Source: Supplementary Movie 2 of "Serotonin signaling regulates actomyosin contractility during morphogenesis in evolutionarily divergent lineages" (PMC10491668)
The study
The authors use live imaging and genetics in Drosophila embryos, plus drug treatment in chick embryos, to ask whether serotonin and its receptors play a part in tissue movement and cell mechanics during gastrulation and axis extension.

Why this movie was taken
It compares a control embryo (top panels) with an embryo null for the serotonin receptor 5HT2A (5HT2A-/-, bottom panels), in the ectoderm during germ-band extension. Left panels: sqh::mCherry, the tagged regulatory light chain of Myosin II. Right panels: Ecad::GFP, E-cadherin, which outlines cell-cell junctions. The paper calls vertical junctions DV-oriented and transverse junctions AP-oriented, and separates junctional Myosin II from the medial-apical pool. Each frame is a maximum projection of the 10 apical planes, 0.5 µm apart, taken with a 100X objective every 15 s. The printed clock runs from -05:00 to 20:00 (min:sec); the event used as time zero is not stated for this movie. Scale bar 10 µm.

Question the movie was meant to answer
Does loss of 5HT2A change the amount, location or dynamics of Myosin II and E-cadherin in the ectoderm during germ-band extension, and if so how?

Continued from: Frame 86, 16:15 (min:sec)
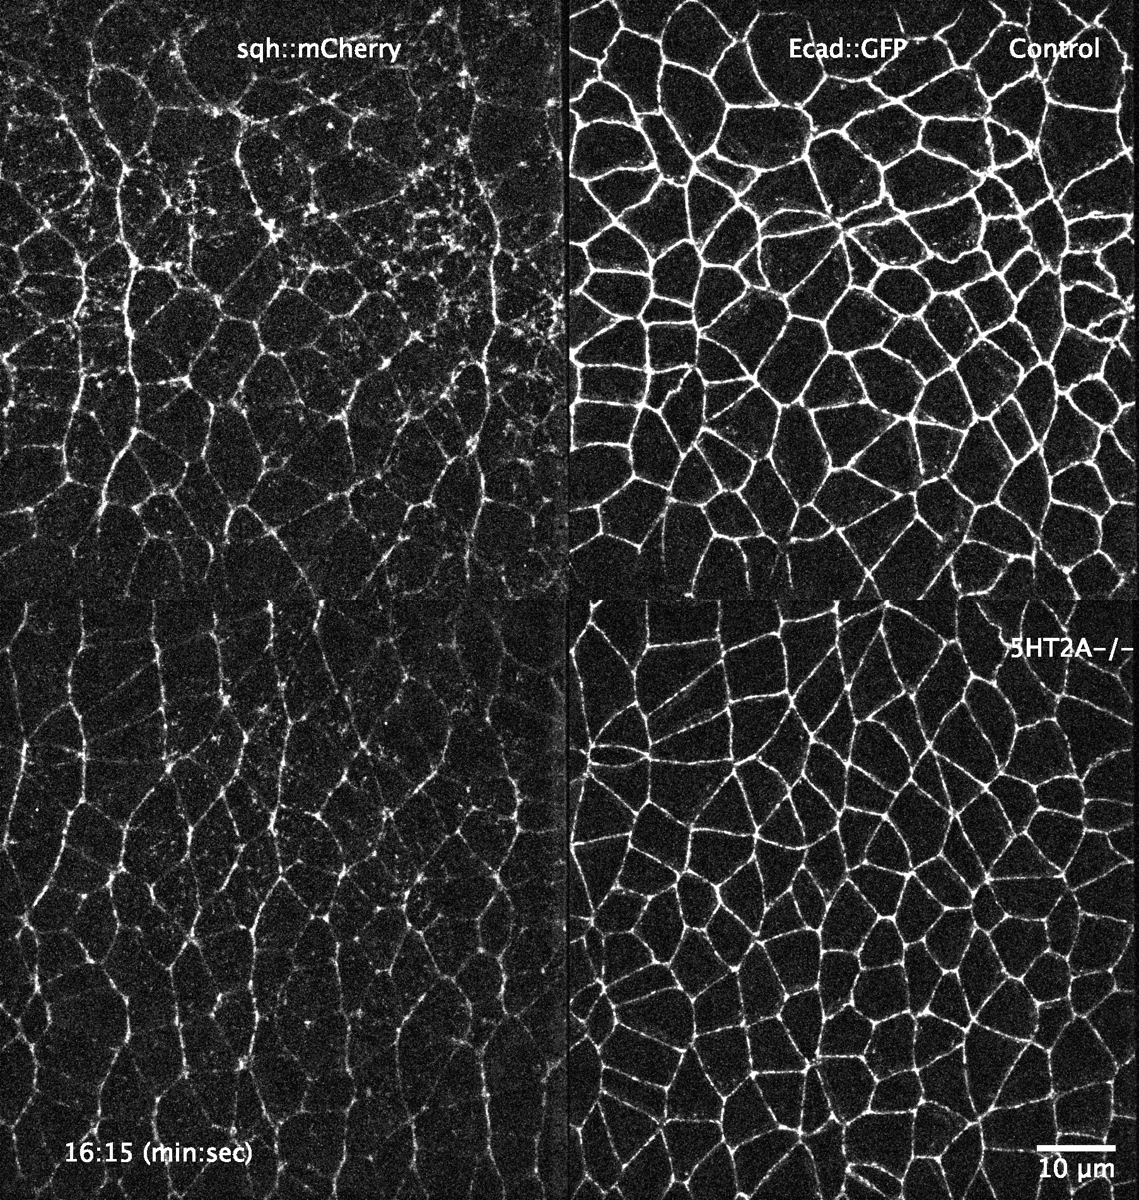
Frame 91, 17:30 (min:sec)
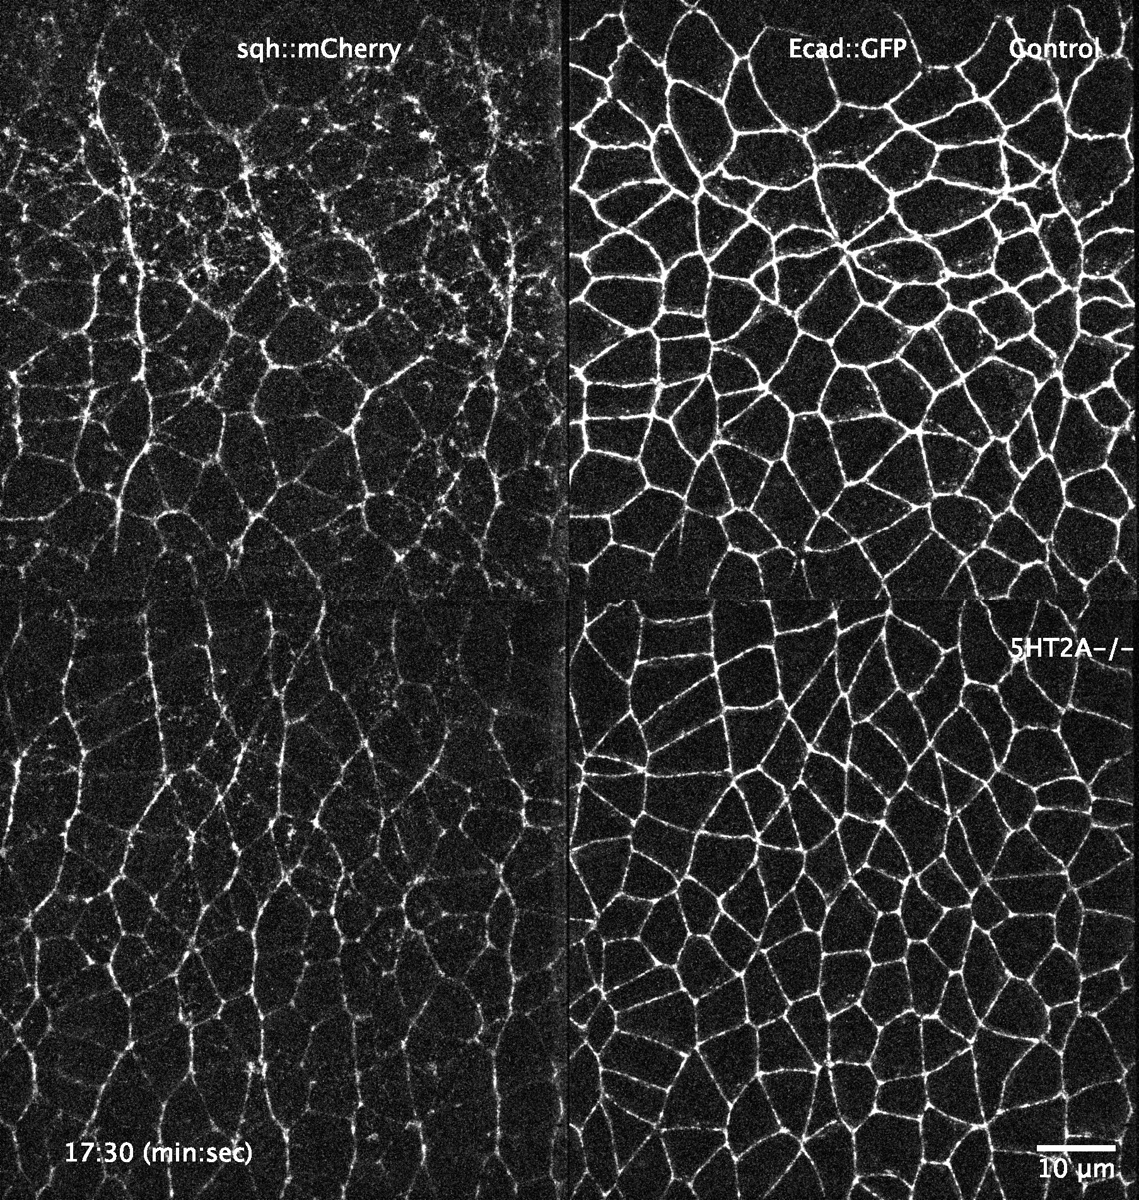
The control ectoderm renews medial-apical contraction around its upper mid-field rosette and draws the tissue together along DV. Coarse Myosin II foci appear across the upper rows by about 17:00, then by 17:30 clusters crowd the rosette vertex and the strong DV line to its left, another medial-then-junctional order, though not proof of flow. The rosette still opens no clear AP-oriented junction. Its vertex moves about 3 µm toward mid-field while cells several rows below move about 1.5 µm, so the cells between are compressed or converging, which uniform drift cannot explain. Extension along AP slows to under 1% per minute in both embryos.

The kinked left mid-field junction straightens by about 17:00, as expected when local pulling eases. In the lower right, a cell narrows to a sliver with wavy E-cadherin, with Myosin II puncta nearby, probably a new contraction.

Mutant Myosin II dims slightly until 16:45 together with E-cadherin, probably a focus shift, then strengthens along thin DV lines with few medial puncta. A mutant group in mid-field exchanges neighbours at about 17:15, and the lens-shaped cell at left remains nearly closed, so limited Myosin II still accompanies remodelling without a comparable burst or crumpling.

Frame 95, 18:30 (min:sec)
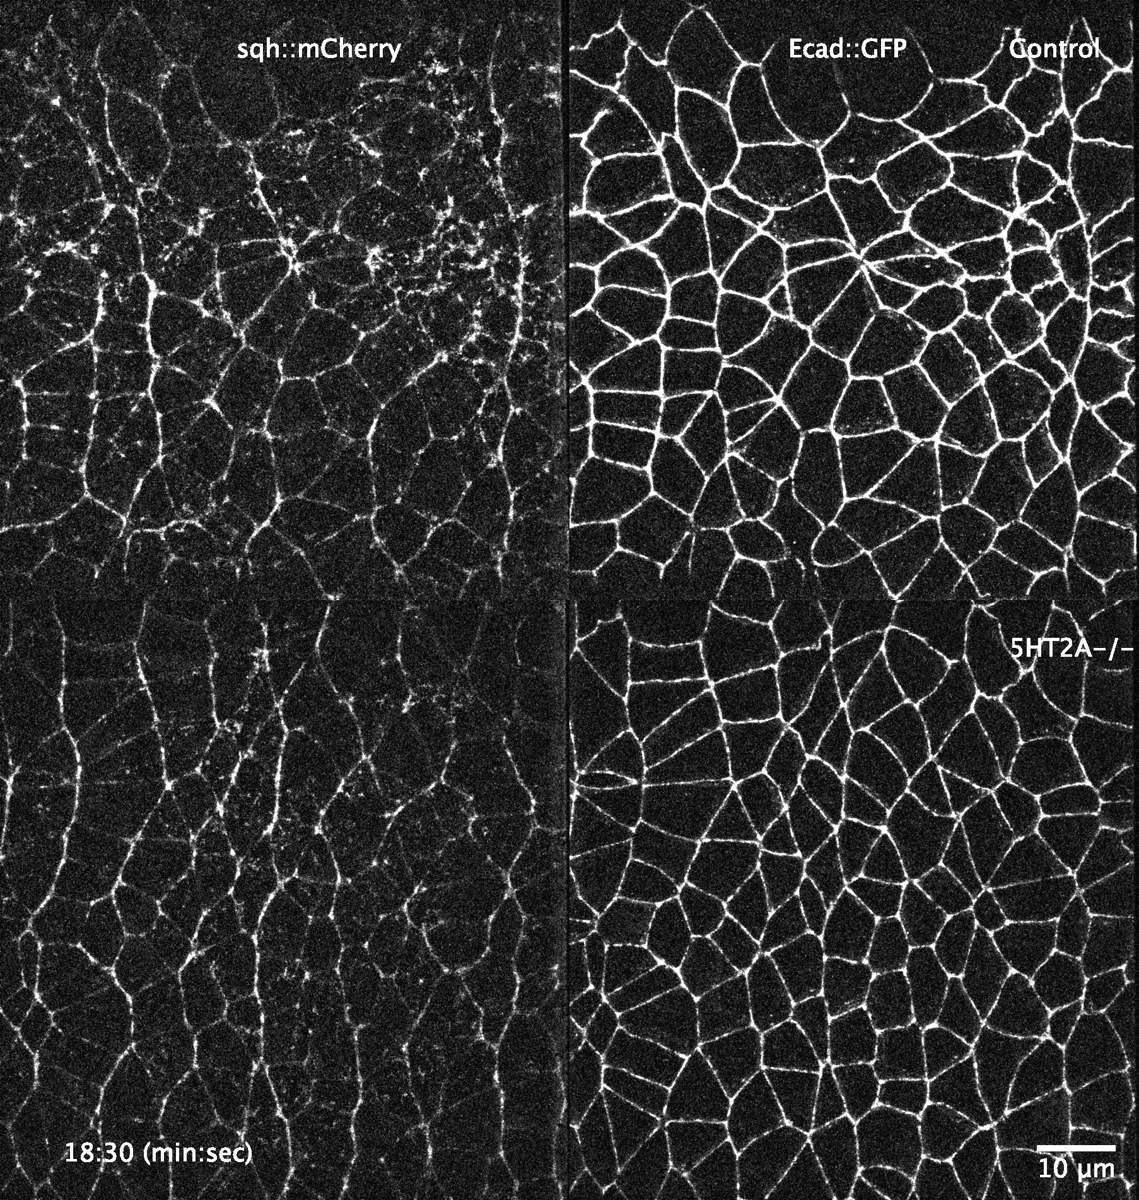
The control ectoderm gathers medial-apical contraction in small apices to the right of the rosette while it thins to the left. Myosin II clusters between the left DV line and the rosette persist to 18:00, then thin as dense clusters build on the right by 18:15–18:30. The left line weakens, and the large upper-row cell beside it is wide and mostly free of Myosin II, as expected on release. Apices right of the rosette flatten into AP-long wedges, with Myosin II and E-cadherin gathering at a second convergence. The rosette and cells below it shift about 2 µm along AP toward the contracting group, while left cells move about 1 µm, so that group may pull on them, although general extension could also contribute. No new AP-oriented junction clearly opens at the rosette.

Mutant DV lines are at their strongest around 18:00. By 18:30 medial puncta collect in upper mid-field, beside a kinked E-cadherin junction, so local contraction and crumpling can occur without 5HT2A, only weakly. Upper mutant rows move 1–2 µm along DV over nearly stationary lower rows, so convergence survives. Near the upper edge a large cell with little Myosin II swells and pushes its lower outline down, perhaps rounding up.

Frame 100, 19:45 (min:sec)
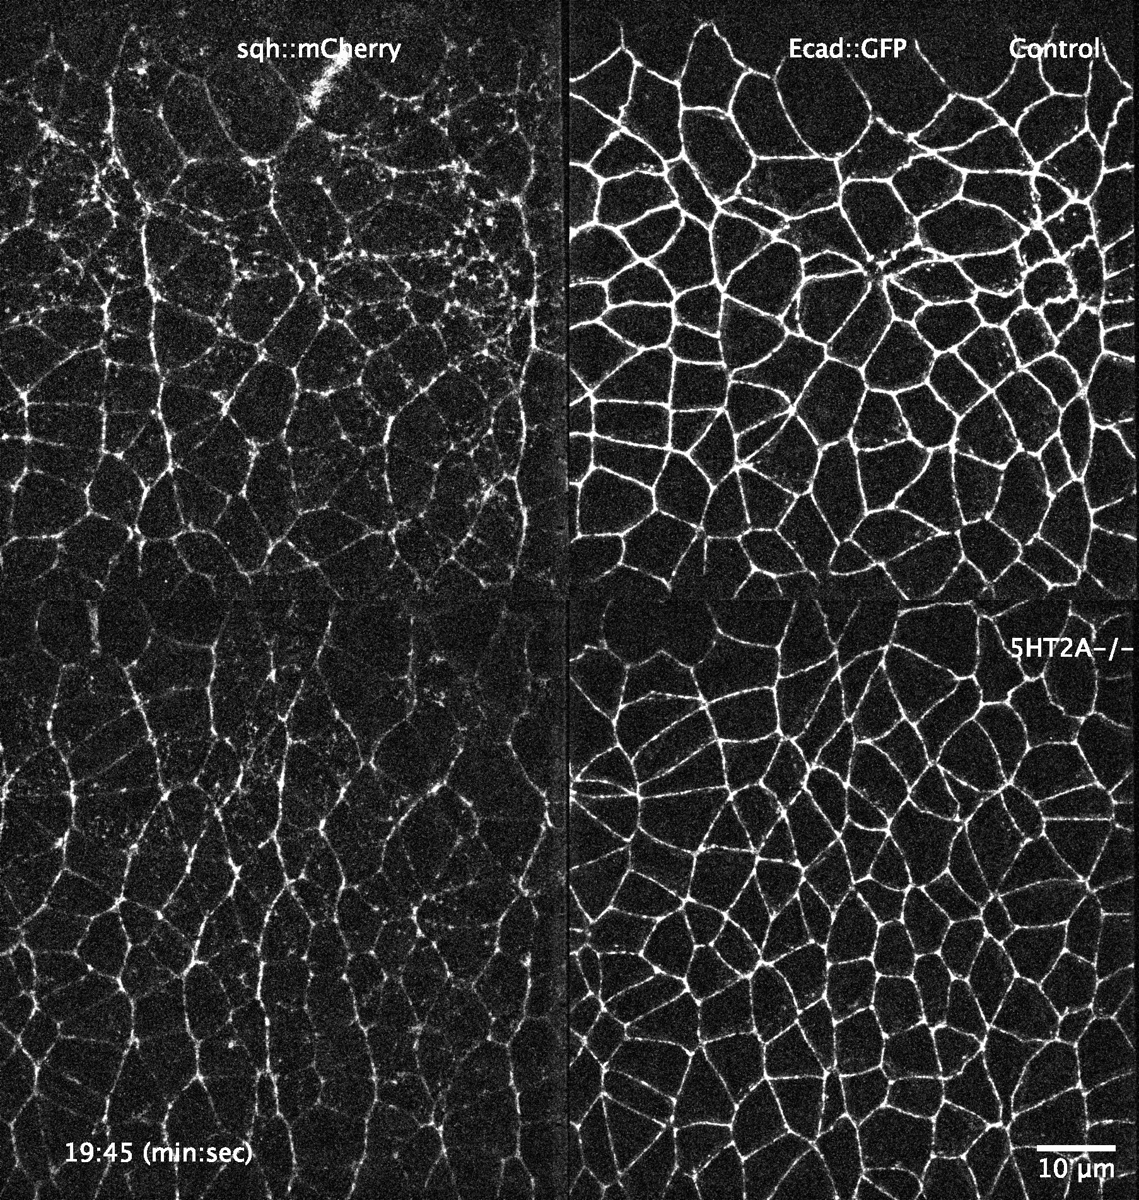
Cells along the upper edge of both sheets begin to divide. In the control, a broad Myosin II bar appears in a large cell by 19:15 and strengthens through 19:45; it has no matching E-cadherin line, so it is probably a cytokinetic furrow. The mutant forms a fainter bar from 19:00, and its cell's lower outline, flat at 18:30, becomes notched where the bar meets it. Without 5HT2A, Myosin II can therefore still assemble into a furrow, which in other fly cells depends on Rho1 activated by the exchange factor Pebble (PMC10238489). The similar timing argues against a long mutant delay. The wide, Myosin-poor control cells that opened in the upper middle around 13:30 are not the dividing ones: they form no bar and have narrowed again, consistent with relaxed apices that later contracted.

The control rosette loosens at its centre: E-cadherin breaks into puncta and the Myosin II focus splits into short strands by 19:45. This may begin resolution, but no clear AP-oriented junction has grown. Medial clusters and beaded junctions persist farther right. Mutant Myosin II remains polarised in thin DV lines, and its medial puncta thin again.

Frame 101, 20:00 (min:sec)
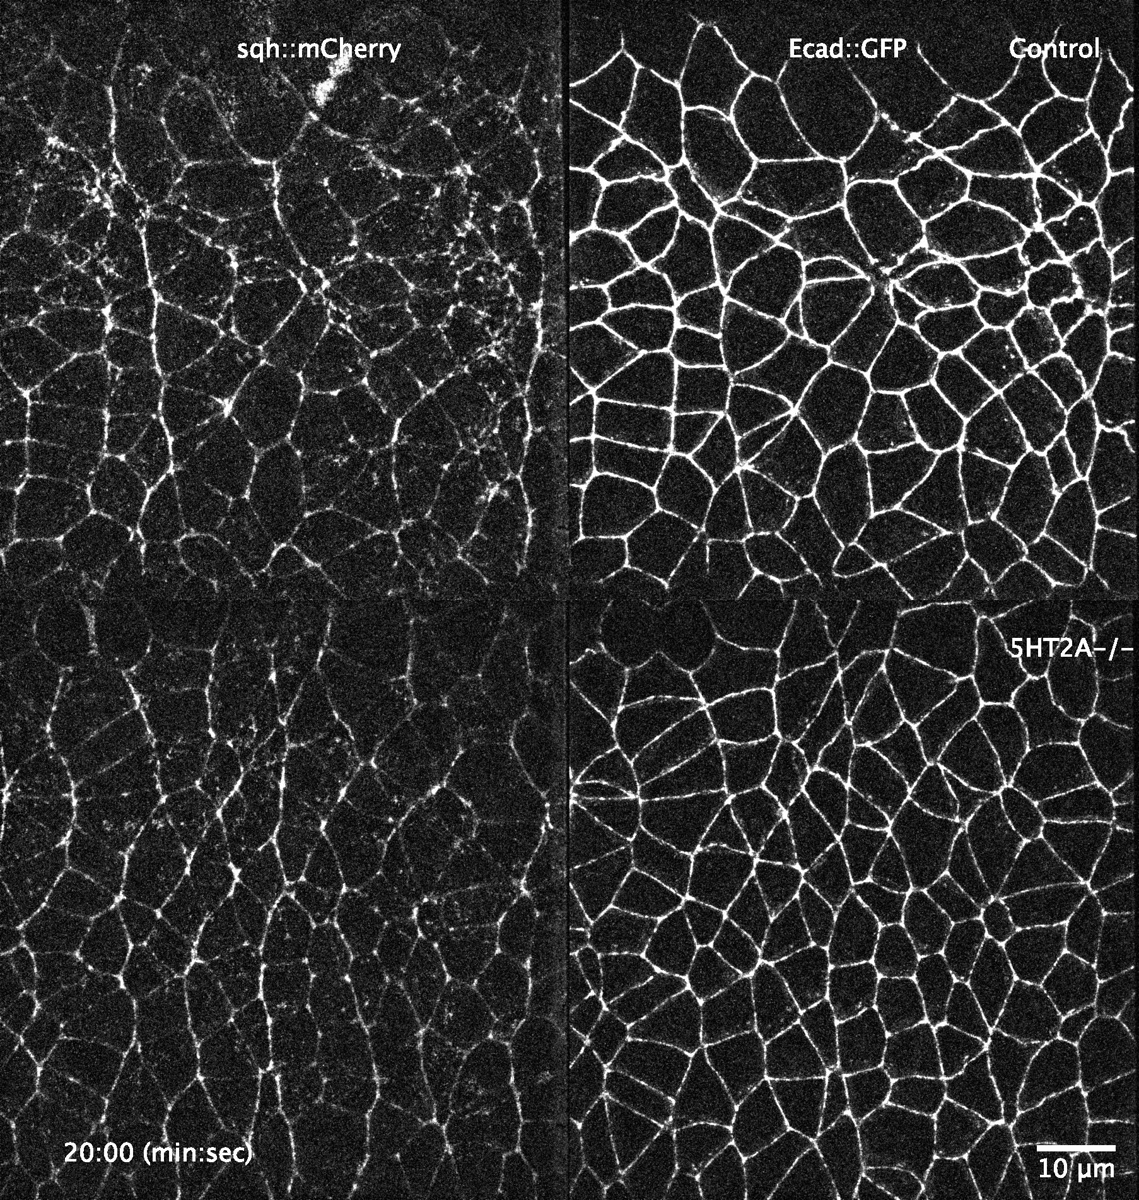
The dividing cells carry on with cytokinesis while the surrounding ectoderm keeps its Myosin II pattern. In the control, the Myosin II bar becomes denser and draws back slightly from the cell's lower edge within 15 s, as expected of a constricting contractile ring, though some of it may leave the imaged planes. The mutant bar stays faint and similar in length, but its cell's lower outline has two rounded lobes meeting at a cusp, which strengthens the case for a furrow. Ring assembly therefore does not require 5HT2A.

The control rosette keeps its beaded, broken E-cadherin centre and short Myosin II strands, so it ends unresolved. Medial clusters gather beside the upper left DV line, and crumpled apices persist at right. Mutant Myosin II remains in thin DV lines with sparse medial puncta, and its E-cadherin stays finer. Across the movie, loss of 5HT2A lowers Myosin II, more in the medial pool (about half of control) than on DV junctions (about 65% at first, 80% later), and lowers E-cadherin to about two-thirds, yet spares planar polarity and neighbour exchange. Mutant tissue extended less than half as much between 03:30 and 10:00, but one embryo each cannot establish rates.

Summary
The ectoderm lengthens along AP as Myosin II pulls on E-cadherin junctions: DV junctions shrink, and the cells lying along DV then meet along new junctions. From -05:00 to 03:30 both sheets slide 18–29 µm along DV and converge, while both load Myosin II onto DV junctions; control cells always carry more. By 01:30 control DV junctions link into multicellular lines, and medial-apical clusters keep forming and dispersing. Completed neighbour exchanges appear from about 00:30 and continue in both embryos, for example in control at 06:15, 09:00 and 11:30 and in mutant at 04:30, 08:30 and 11:45. Control cells spread along AP at 4–5% per minute between 03:30 and 10:00, mutant cells at 1–3%; later the rates are similar. Control apices narrow and reopen, their E-cadherin outlines crumpling during strong bursts (11:15). A rosette tightens from 15:00 and is unresolved at 20:00. The mutant keeps thin DV lines, few medial clusters and finer E-cadherin. Probable cytokinetic furrows appear in both from about 19:00.

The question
Partly answered. Loss of 5HT2A lowers Myosin II in both pools while DV polarity survives. The junctional deficit narrows, from about 65% of control at -05:00 to about 80% from 03:30 on; the medial pool stays near half, with very few bright clusters (strongest contrast at 11:15). E-cadherin is at about 75% of control at first and 65% later. Mutant medial Myosin II still fluctuates, and apices shrink as it rises, as in control, though less tightly, so pulsing is weakened, not abolished. Extension is slower until about 10:00, and exchange may be somewhat rarer per cell, but these counts are rough. With one embryo each, stage, reporter dose and imaging could contribute. In the paper's Supplementary Movies 7 and 9, 5HT2A-/- Myosin II is again lower and again gains on control. In Movie 7, 5HT2A-/- E-cadherin starts lower but reaches control level by about 15:00, so the E-cadherin effect is less secure.

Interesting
1. E-cadherin outlines crumple about 15 s after medial Myosin II peaks, in control and, more weakly, in mutant, and smooth afterwards (11:15–12:15; 14:00–15:30). Apical area may shrink faster than junctional membrane is removed; in other work, membrane uptake through Rab35 compartments ratchets this shrinkage (PMC5589913). I am fairly sure of the association, less of the cause. Track tortuosity after blocking endocytosis or activating Rho1 locally with light.

2. Within single cells, medial Myosin II rises do not consistently precede rises around the cell outline in either embryo, although a few local sequences look medial-first (06:30–07:00; 15:00–15:30). Flow may be confined to particular junctions, or the pools may be fed separately. Confidence is moderate, because averaging over the whole outline could hide directed flow. Follow flow vectors toward each junction at 2–5 s intervals.

3. The mutant recovers most of its junctional Myosin II but little of its medial pool, and extension lags chiefly from 03:30 to 10:00. Medial contractility may set the speed of early extension while junctional polarity permits exchange. Pull from neighbouring tissue could also differ. Confidence is low. Measure exchange and extension in more embryos, and restore medial Rho1 activity alone.

